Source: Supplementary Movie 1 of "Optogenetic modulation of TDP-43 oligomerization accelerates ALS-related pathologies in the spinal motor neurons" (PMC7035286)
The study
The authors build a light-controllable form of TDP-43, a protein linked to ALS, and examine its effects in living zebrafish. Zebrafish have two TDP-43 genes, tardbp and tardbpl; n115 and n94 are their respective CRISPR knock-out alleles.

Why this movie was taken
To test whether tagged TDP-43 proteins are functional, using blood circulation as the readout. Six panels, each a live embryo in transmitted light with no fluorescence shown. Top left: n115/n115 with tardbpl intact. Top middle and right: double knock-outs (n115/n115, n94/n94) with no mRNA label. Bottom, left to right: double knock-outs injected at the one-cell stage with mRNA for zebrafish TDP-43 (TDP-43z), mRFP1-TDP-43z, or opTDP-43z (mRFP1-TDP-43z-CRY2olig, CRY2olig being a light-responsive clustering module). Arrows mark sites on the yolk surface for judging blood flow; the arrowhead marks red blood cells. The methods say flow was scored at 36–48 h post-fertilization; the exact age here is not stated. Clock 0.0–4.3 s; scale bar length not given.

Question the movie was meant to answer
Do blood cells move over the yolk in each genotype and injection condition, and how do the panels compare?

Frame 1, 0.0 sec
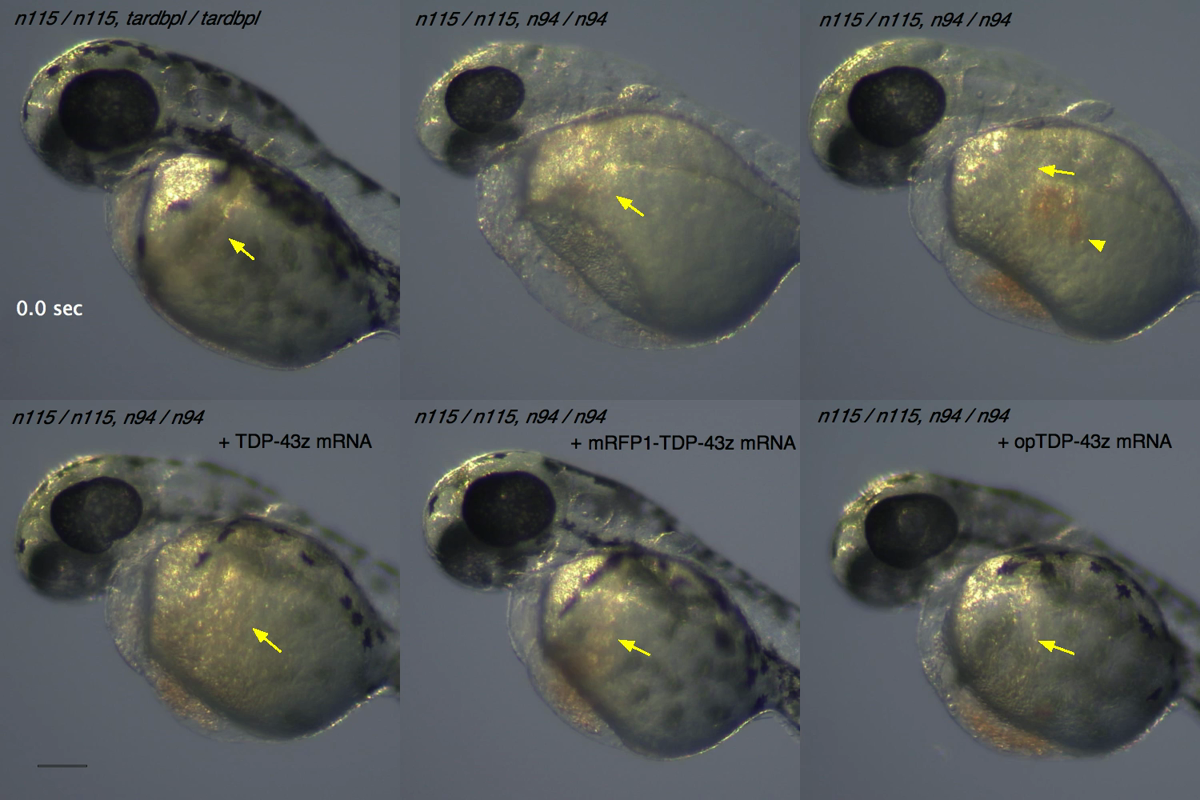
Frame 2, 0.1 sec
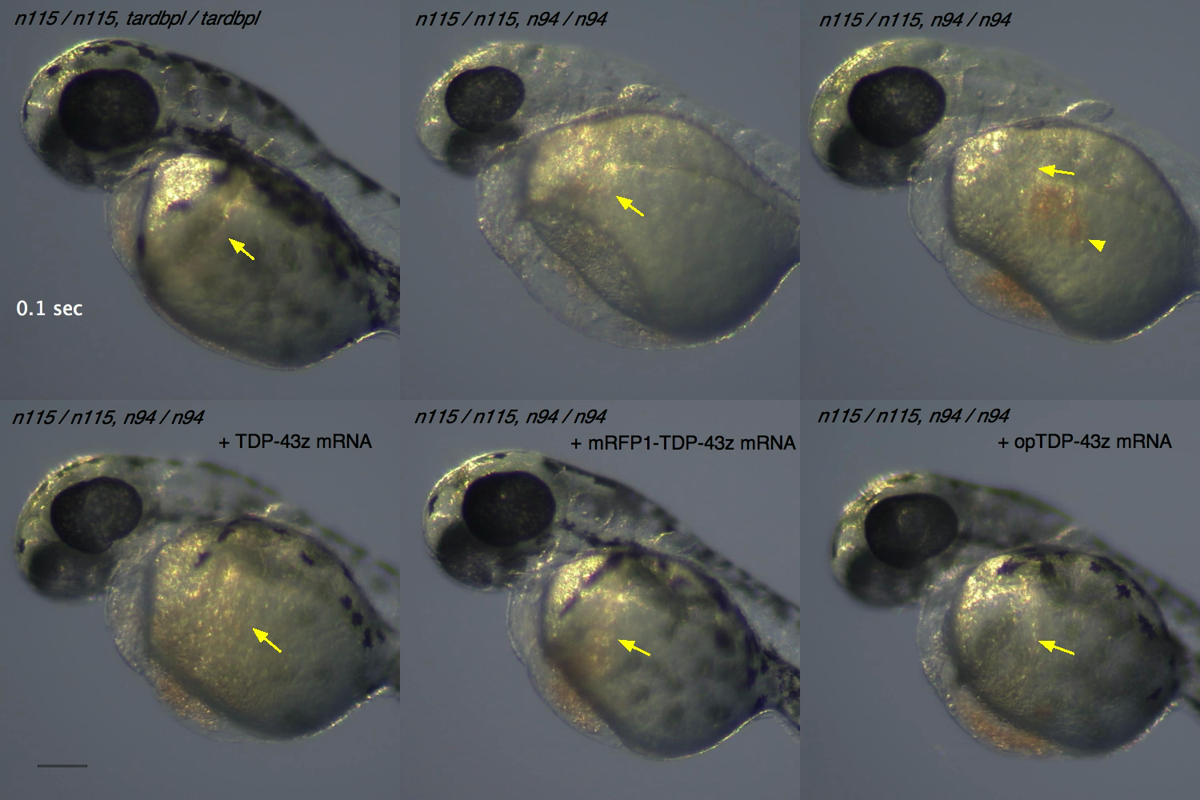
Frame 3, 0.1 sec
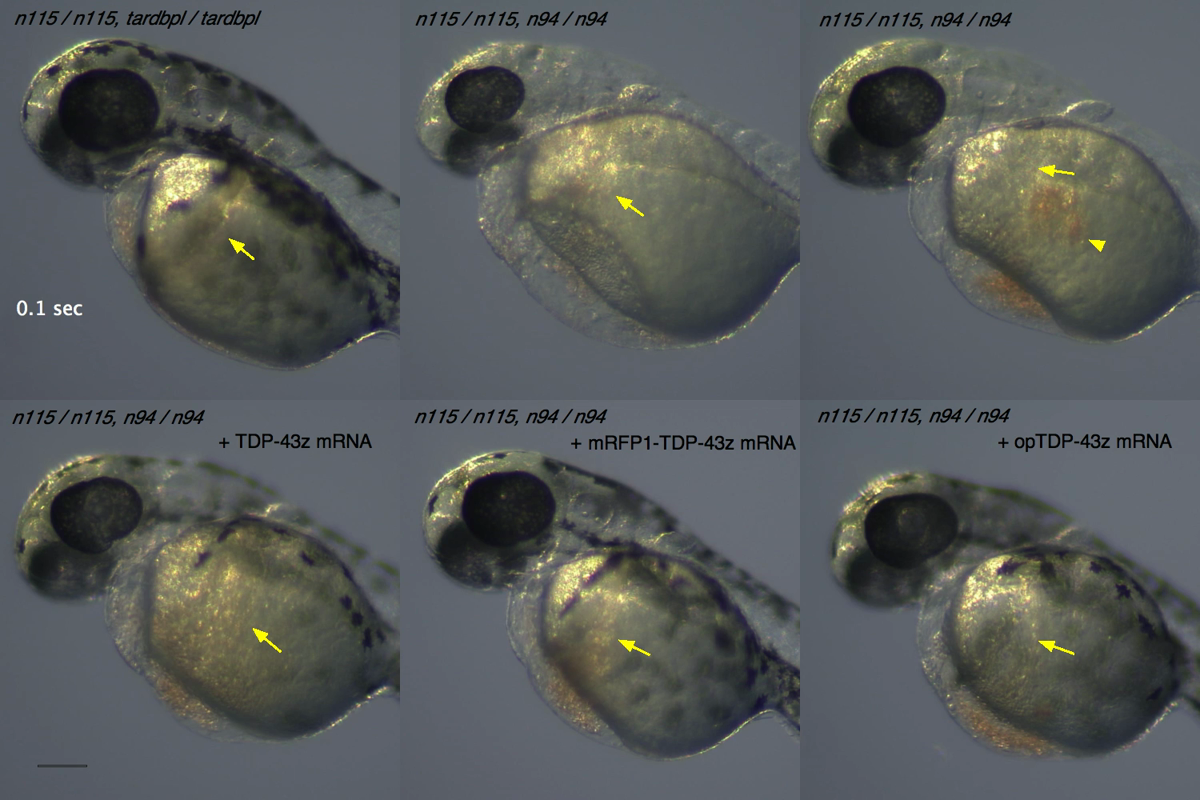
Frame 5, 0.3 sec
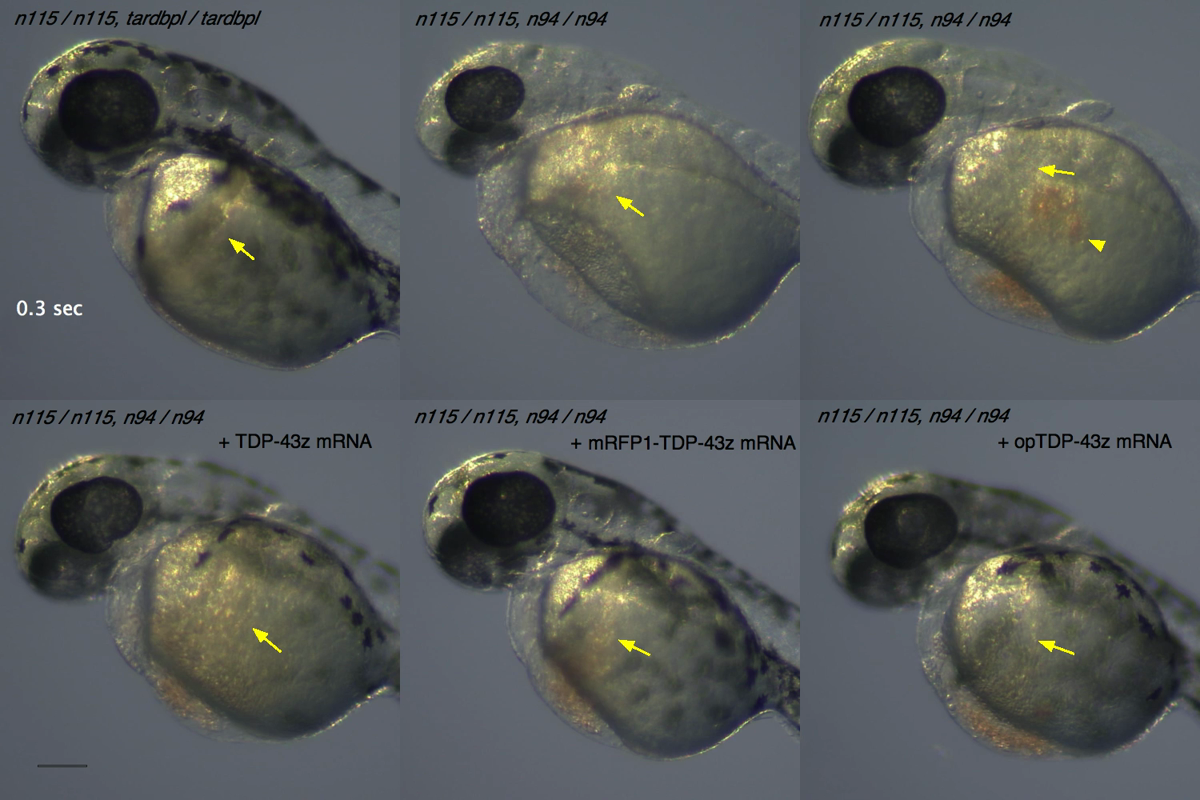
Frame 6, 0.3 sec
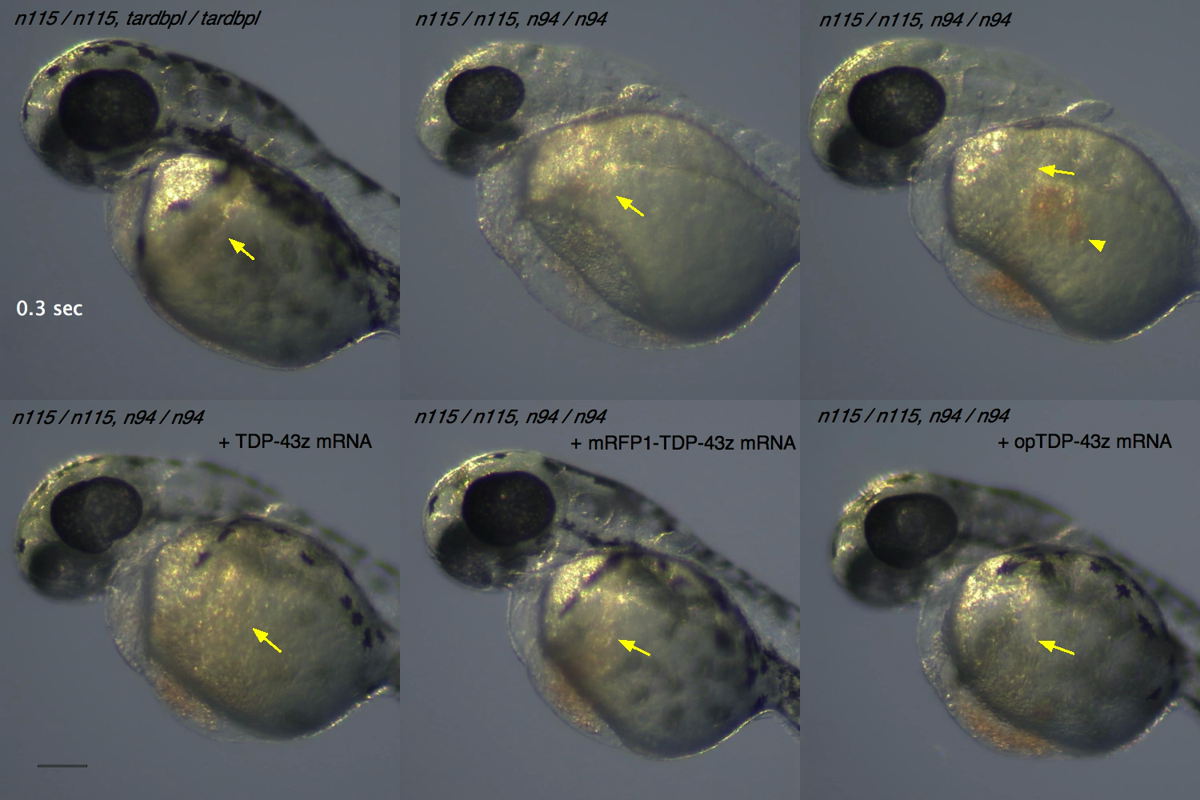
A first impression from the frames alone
Double knock-outs pigment the eye but show no obvious body melanophores, and TDP-43 mRNA restores them. Seen: both uninjected knock-outs have dark eyes, but no clear melanophores on trunk or yolk. The tardbpl-intact embryo and all three injected embryos have them. Known: retinal pigment epithelium comes from neuroepithelium, while body melanophores come from migrating neural crest. Inference: TDP-43 may be needed for crest melanophore specification, migration, survival or melanisation. A general delay could look similar, although a well-pigmented eye makes a large delay less comfortable in the arrowhead embryo. The background mentions only blood flow.

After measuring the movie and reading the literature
Pale knock-out fish, cause probably not TDP-43
The two untreated TDP-43 double knock-out fish in this movie really do have dark eyes and no visible black skin cells, but the paper's own still picture shows a 48-hour double knock-out of the same genotype covered in black skin cells, so losing TDP-43 is not by itself enough to remove them.

The tests that would settle the cause cannot be run here: the fish's ages, parents, pigment genes and PTU history are not given, and no pigment counts exist.

Body melanophores come from migrating neural crest, whereas the black layer of the eye forms in place from the optic cup. A black eye with a clear body therefore suggests a crest-specific problem. The first reader saw this in the uninjected TDP-43 double knock-outs and proposed that TDP-43 is needed for body melanophores and that its mRNA restores them.

The sight is real: 2 of 2 uninjected double knock-outs are pale, 0 of 3 injected ones. No yolk pixel falls below L*=20 in the pale fish, against 3.0, 7.1 and 8.7% in the injected ones and 18.6% with tardbpl intact. Every frame agrees, and enhanced zooms show no faint melanophores.

A requirement for TDP-43 is not supported. Supplementary Fig. 1d shows one n115/n115, n94/n94 larva at 48 hpf, with swollen heart and stacked blood, carrying abundant melanophores on head, trunk, yolk and tail. The genotype is therefore not sufficient to abolish them. Counting that fish, 2 of 3 are pale; against 0 of 3 injected, this is not significant (p = 0.40). That figure is a single fish, and its legend does not mention injection.

Why these two are pale is untested. Simple delay fits top middle, which has a small eye (78 px), better than top right, whose eye (96 px) matches the injected fish (92-94 px). A nacre-like allele would give this look (established knowledge), but both fish would have to carry two copies, a 1 in 16 chance for an unlinked allele from carrier parents. Late PTU is possible because the laboratory used it for confocal work, though the top-right eye is no paler than an injected one. I give causes other than TDP-43 about 80% together and cannot choose firmly among them.

Against my reading stand the perfect split within the movie and the overlap between delay and a TDP-43 effect: a delay could itself be caused by losing TDP-43. 'Restores' was not seen; it is one fish per mRNA, presumably chosen for restored blood flow.

The paper does not discuss pigment in the passages searched. An independent double mutant paper describes nerve, muscle and vessel defects, and keyword search found no pigment defect; the original description could not be opened.

What survives is a possible transient or partly penetrant lag before 48 hpf, testable by counting melanophores over time in stage-matched, genotyped siblings without PTU and with mitfa sequenced.

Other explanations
TDP-43 loss delaying or variably blocking melanophores, prevented by mRNA (about 18%). For: 2 of 2 against 0 of 3 in the movie, exactly the direction predicted. Against: 1 of 1 pigmented double knock-out in Supplementary Fig. 1d; injected fish presumably chosen for restored flow (about 50% were); siblings not stated. 

Age or general delay (about 20%, inside the 80%). For: exact age unstated, scoring 36-48 hpf, figure at 48 hpf; top middle has a smaller eye (78 px) and a swollen heart sac. Note that a delay caused by TDP-43 loss would also look like this, so it overlaps the rival above. Against, for top right only: eye 96 px against 92-94 in injected fish; raised fin bud; by eye the ear lies as close behind the eye as in top left (rough, not measured; ear unclear in top middle and blurred in bottom right). 

Imaging or display artefact, or aggregated pigment granules (about 2%). For: focus differs among panels. Against: backgrounds L* 35.8-40.0, black eyes, all 66 frames agree; aggregated cells would remain black dots and none is seen.

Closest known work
Nearest opened: PMC7035286 (source), same genotype; Supplementary Fig. 1d shows the opposite pigment state. PMC10299809 (opened, passages): an independent tardbp-/-; tardbpl-/- fish with motor neuron, muscle and vessel defects and non-perfused vessels; keyword search found no pigment phenotype. The first description it cites, Schmid et al. 2013, could not be opened, so an earlier pigment remark cannot be excluded. PMC5417676 (opened, passages): tardbp mutant, neuromuscular; keyword search found no pigment phenotype. PMC8012537 and PMC11520980 (opened, keyword search only): no pigment phenotype found. PMC2483736 endzone (abstract opening; one keyword search inside, no match): fewer chromatophores, a different mutant. PMC3489725 (opened; only its reference list matched, citing the nacre paper). Left as new: nothing established, only an unexplained difference between individual fish of one genotype.

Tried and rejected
Black top-hat spot counting as a melanophore count: rejected, it detects yolk texture, yolk rim and blood, and gave top right (4.4% of yolk) more than bottom right (3.5%). Automatic eye segmentation: rejected, it merged both eyes and missed part of the paler ones. Yellow-green dorsal tint as a sign of surviving xanthophores: rejected, b* above background is 7.0-10.9 in all six and iridescence could give it. Ear-to-eye distance as a staging measure: outlines too unclear in several panels to measure. Movie 6 as a test: no knock-outs. Title and abstract searches for TDP-43 with pigment or neural crest: no relevant paper. The category 'artefact' means a confounded comparison, not a false image.

